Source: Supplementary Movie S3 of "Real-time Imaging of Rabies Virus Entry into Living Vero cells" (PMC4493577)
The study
The authors label particles of the live attenuated rabies vaccine strain SRV9 with a fluorescent dye, add them to cultured Vero cells, and follow individual particles by time-lapse confocal microscopy. They also use inhibitors to test which cell machinery matters for the interaction between virus and cell.

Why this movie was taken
It follows one virus particle together with clathrin in a live cell. Vero cells were transfected with pEGFP-LCa, so clathrin light chain is green; SRV9 was labelled with Cy5-NHS and is shown in red. Overlap of the two appears yellow. No drug treatment is mentioned for this movie. It is a single merged two-colour panel, a small cropped field (118 by 64 pixels), 10 frames of which about 9 are distinct, stated as 13.4 s per frame. No clock or scale bar is visible in the frames supplied; the scale and the time after virus addition are not given.

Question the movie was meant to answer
How does a single virus particle behave over time relative to the clathrin-labelled structures around it?

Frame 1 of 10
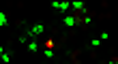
A Vero cell is meeting a rabies virus particle, and the question is whether its clathrin machinery takes that particle in. Clathrin triskelia, each built of three heavy and three light chains, assemble with adaptors into a lattice that bends the plasma membrane into a pit; dynamin then cuts the vesicle free and the coat is stripped off. In other cells a typical pit lasts about a minute, and work on the related vesicular stomatitis virus shows bullet-shaped particles entering through incompletely coated pits that need actin to close. After uptake, endosomal acid triggers the rabies glycoprotein to fuse.

Here EGFP–light chain marks many separate clathrin structures. Most are compact spots, probably pits or coated vesicles, while the larger patches and one ring-like cluster could be plaques, grouped pits or coated endosomes. One Cy5-labelled SRV9 particle lies among them, and clathrin signal overlaps only one side of it; the nearest bright clathrin spot is separate. The particle may therefore be sitting at a small or forming coat, but a single frame cannot distinguish recruitment from chance proximity within the resolution limit, nor surface from interior. Whether the clathrin grows, travels with the virus or leaves it will be the test.

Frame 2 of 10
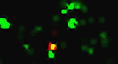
The SRV9 particle now has more clathrin with it: within one 13 s interval the overlap grows from under a third to nearly half of the virion's image, leaving the rest virus-only. This fits triskelia adding to a coat beneath a bound virion. The virus signal itself also rises by about 40%, however, so the virion coming into better focus could account for part of the gain. Against that, many other clathrin structures, including the ring-like cluster, dim or drop out. Some may have uncoated, or they may lie at a different depth from the virion.

The virus shifts by about the same amount and direction as the large persistent clathrin patches, so most of its movement is probably shared cell or stage drift, not transport. The neighbouring clathrin spot does close in on the particle until they nearly touch, yet remains distinct and keeps its size, so it is not clearly the source of the added clathrin. Internalisation is still unproven.

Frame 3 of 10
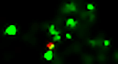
The SRV9 particle keeps its contact with clathrin in much the same proportion: about half of the virion is still overlapped, on the flank that carried clathrin before, and the opposite flank stays virus-only. Both signals on it fall together, the virus by nearly half and the clathrin by about a third. Uncoating would remove clathrin and spare the virus, so this is better explained by the virion and its clathrin shifting in depth together, or by a change in focus. The coat neither clearly grows nor clearly comes off.

The neighbouring clathrin spot nearly doubles in area while staying beside the virus, perhaps by adding triskelia, merging with another structure or coming into better focus. New clathrin structures also appear on the particle's other side as fainter ones vanish, too wide a change to credit to the virus.

The large outlying clathrin patch moves much farther than the virus or the central patch, so shared drift cannot explain it. It may be a mobile clathrin-bearing endosome rather than an anchored plaque. The virus shifts only slightly, showing no clear directed transport.

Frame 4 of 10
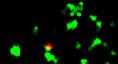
The SRV9 particle stays with clathrin over a similar share of its area, but the contact moves round by about a quarter turn. The overlap now lies more squarely on the flank facing the neighbouring clathrin cluster, and clathrin extends past the virus there until it almost reaches that cluster. Overlap in all four frames, spanning about 40 s, makes a momentary crossing less likely. The turn suggests a small clathrin structure and the virion shifting against each other, or different structures touching in turn, more than a coat steadily enclosing the particle; but it is a small fraction of the virion's blurred image, so it is weak evidence. Forty seconds is also within an ordinary pit's lifetime, so uptake remains open.

The virus barely moves, so it is probably still confined, at the membrane or just beneath it. By contrast, the large outlying clathrin patch, if it is the same structure, again travels far at similar size, strengthening the mobile-endosome reading. The neighbouring cluster lengthens, while the clathrin on the virus's other side disappears. Many distant structures brighten together, so a focus change probably contributes to both.

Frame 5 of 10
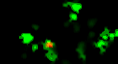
The SRV9 particle now sits within a broader clathrin-rich area: overlap covers nearly all of it, and clathrin extends past the virus on several sides, leaving only one edge mainly virus. This is the widest coverage so far, after about 54 s of contact, but the clathrin over the virion is dim and spread out, not concentrated into a bright coat. It could reflect coat growth around the virion, or the virion lying against a larger clathrin-bearing structure, such as a plaque or endosome, or light from clathrin just out of focus.

The neighbouring clathrin cluster dims by about a third, takes on a ring-like shape and joins the clathrin around the virus. A coated endosome seen in section or a ring of pits would fit; clathrin may be passing between them, but fusion cannot be told from overlap at this resolution.

The virus hardly moves, while the large outlying patch, if the same structure, again travels far, now toward it. That supports a mobile endosome beside a confined virion. Widespread rearrangement elsewhere keeps focus change possible.

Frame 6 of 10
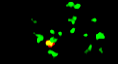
The SRV9 particle and its clathrin brighten together: virus signal rises by more than half and the clathrin over it by nearly as much again as before, so their balance changes little. The clathrin that was thin and spread out is now bright and compact over about two-thirds of the virion, with virus-only edges on the side facing the lower clathrin cluster. Triskelia may be adding to an incomplete coat, but adding clathrin cannot brighten the virus dye, and many distant structures also sharpen, so focus or depth probably accounts for much of the gain. Contact has now lasted about 67 s, around an ordinary pit's lifetime; in other cells, pits carrying vesicular stomatitis virus last about 110 s against 51 s for empty ones (PMC2667253), so a coat still present here would not be unusual.

The lower cluster separates from the virus and loses its ring-like form, so its joining in the last frame was contact or blurred overlap, not lasting fusion. Clathrin instead projects from the virion's opposite flank, again suggesting changing neighbours. The large outlying patch comes closer but stays separate, and at half its former size it is less surely the same structure. The virion remains nearly stationary, so nothing yet shows internalisation or transport.

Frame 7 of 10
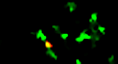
The SRV9 particle is still held with clathrin after about 80 s, but both signals shrink together: the shared area contracts to a smaller core with a virus-only edge on one side. Uncoating alone should remove clathrin and spare the virus dye, so the paired loss points more to the virion and its clathrin shifting together in depth, or to a focus change. Inward movement of a coated carrier is possible but unproven.

The clathrin projecting from the virion's flank last time is gone, so it was probably a passing neighbour. A larger patch, probably the approaching one, now stretches almost to the virion, while the lower cluster dims, elongates and meets its other side. The virion thus sits between two clathrin structures, its own position barely changed.

Away from the virus, compact spots give way to large patches and a faint network with dark gaps, perhaps deeper endosomal or Golgi-associated clathrin, which strengthens the case for a focus change.

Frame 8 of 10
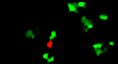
The SRV9 particle has lost its clathrin overlap: after at least 80 s, the virion shows only virus signal, nearly as bright as before and hardly displaced. Taken alone, loss of clathrin with the virus dye spared is what uncoating predicts, and the previous frame's paired dimming did not show it. In other cells, a burst of auxilin lasting only 5–7 s accompanies uncoating of vesicles with or without vesicular stomatitis virus (PMC2667253), so one 13 s interval is long enough. The virion may now be in an uncoated vesicle.

The rest of the cell weakens that reading. In this same interval nearly every other clathrin structure in view also leaves its place, nine of ten when the virion's own clathrin and the lower cluster are counted as one, whereas in earlier intervals a quarter to a half stayed. Losing clathrin is therefore not special to the virus-bearing site. A focus change could do this, though the virion's steady brightness argues against a large one; clathrin may also have moved. A compact clathrin spot now touches one end of the virion, so its clathrin may have slid off, or the coat may have disassembled without scission. The lower cluster, now an open arc, separates, and the large patch that had almost reached the virion can no longer be identified. The virion shows no transport away, so internalisation remains unproven; continued absence of clathrin would favour uncoating.

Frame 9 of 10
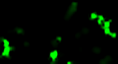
The SRV9 particle has disappeared from view within one 13 s interval, having been bright and almost stationary until now. If frame 8 did show uncoating, the freed vesicle may have been carried off: in other cells, microtubule motors move endosomes at around a micrometre per second, enough to leave the plane or this small field between frames. The departure itself was not captured, so this remains a guess.

A surface-bound virion drifting back into the medium would look the same. Gradual bleaching fits poorly with such abrupt loss, and acid-triggered fusion dispersing the dye seems too early: in vesicular stomatitis virus, the viral core separates from the matrix protein 15–20 min after entry (PMC2904772). The virus channel is empty right across the field, without even background, so a dimmed virion just below the display cut-off would also look gone.

Clathrin also rearranges almost everywhere: the spot that touched the virion is replaced by a small dim one, the arc below gives way to a compact patch, and a chain of bright structures appears far away. A focus shift could therefore hide the virion too. Frame 8's test, continued absence of clathrin from the virus, cannot be made here.

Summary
Clathrin triskelia assemble with adaptors to bend the plasma membrane into a pit; after dynamin cuts the vesicle free, auxilin and Hsc70 strip the coat, and rabies virus later fuses in acidic endosomes. That sequence comes from other work; this movie shows only clathrin light chain and dyed virus.

From 0 to about 80 s, one nearly stationary SRV9 particle overlapped clathrin in every frame. Clathrin covered under a third of the virion at 0 s, about half from 13 to 40 s, nearly all but dimly at 54 s, and about two-thirds, brightly, at 67 s. By 80 s both signals had shrunk together, and the virion lay between two larger clathrin structures. At about 94 s the virion had lost its overlap but kept its brightness; by 107 s it was gone from view, and at about 121 s it was still absent, with much less clathrin left in the field.

This order fits coated uptake, uncoating and departure, but a focus change or detachment from the surface could produce the same ending. The clathrin around it rearranged throughout, with no clear response to the virus.

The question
The virion stays almost in place and overlaps clathrin for at least 80 s (frames 1–7), with changing amount and position. It then appears without clathrin (frame 8) and disappears (frames 9–10). Moving the virion's outline to other places in the same frames rarely gives such continuous overlap, so the contact is unlikely to be a momentary crossing. Its length would suit a virus-bearing pit: those carrying vesicular stomatitis virus last about 110 s in other cells (PMC2667253). Loss of clathrin before loss of virus is the order expected for uncoating, but nearly all other clathrin structures left their places in that same interval, so the loss is not specific to the virus.

The movie therefore answers the question partly. It shows how the association changes, but not that clathrin was recruited by the virus or internalised it: there is one particle, no arrival, no marker for scission or depth, and 13.4 s sampling. Dim signal is also cut off in the later frames, so a faint virion would be missed. The frames also cannot show whether clathrin is required.

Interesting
1. Virus-associated clathrin rises and falls instead of growing steadily, and several of these changes are shared by the virus dye (frames 2, 3, 6 and 7), which coat assembly cannot explain. Movement in depth or focus probably drives much of it; an incomplete coat, or several small structures touching the virion in turn, could add to it. Confidence in a real coat change is low. Fast TIRF imaging with AP2 and dynamin markers, comparing virus-bearing with empty pits, would test it.

2. A large clathrin patch seems to move stepwise towards the virion (frames 2–6), almost reaching it by frame 7, just before overlap is lost; it then cannot be identified. It may be a clathrin-bearing endosome. It halves in size between frames 5 and 6 and some steps are several virion widths long, so I am moderately confident something mobile is there, unsure that it is one object, and doubtful about transfer of virus. Rab5 or EEA1 co-imaging in fast 3D, with nocodazole, would help.

3. Clathrin stays just below the virion for nine frames, about 107 s, switching between compact, ring-like and arc forms; it outlasts the virion by one frame and is gone in frame 10. It could be a plaque, grouped pits at a hot spot or an endosome; in other cells plaques last about 270 s on average and isolated pits about 60 s (PMC2731173), but the lifetime here is only a minimum because it was present at the start. Super-resolution or correlative electron microscopy could resolve it, and comparing many virus positions with random ones would show whether such proximity exceeds chance.

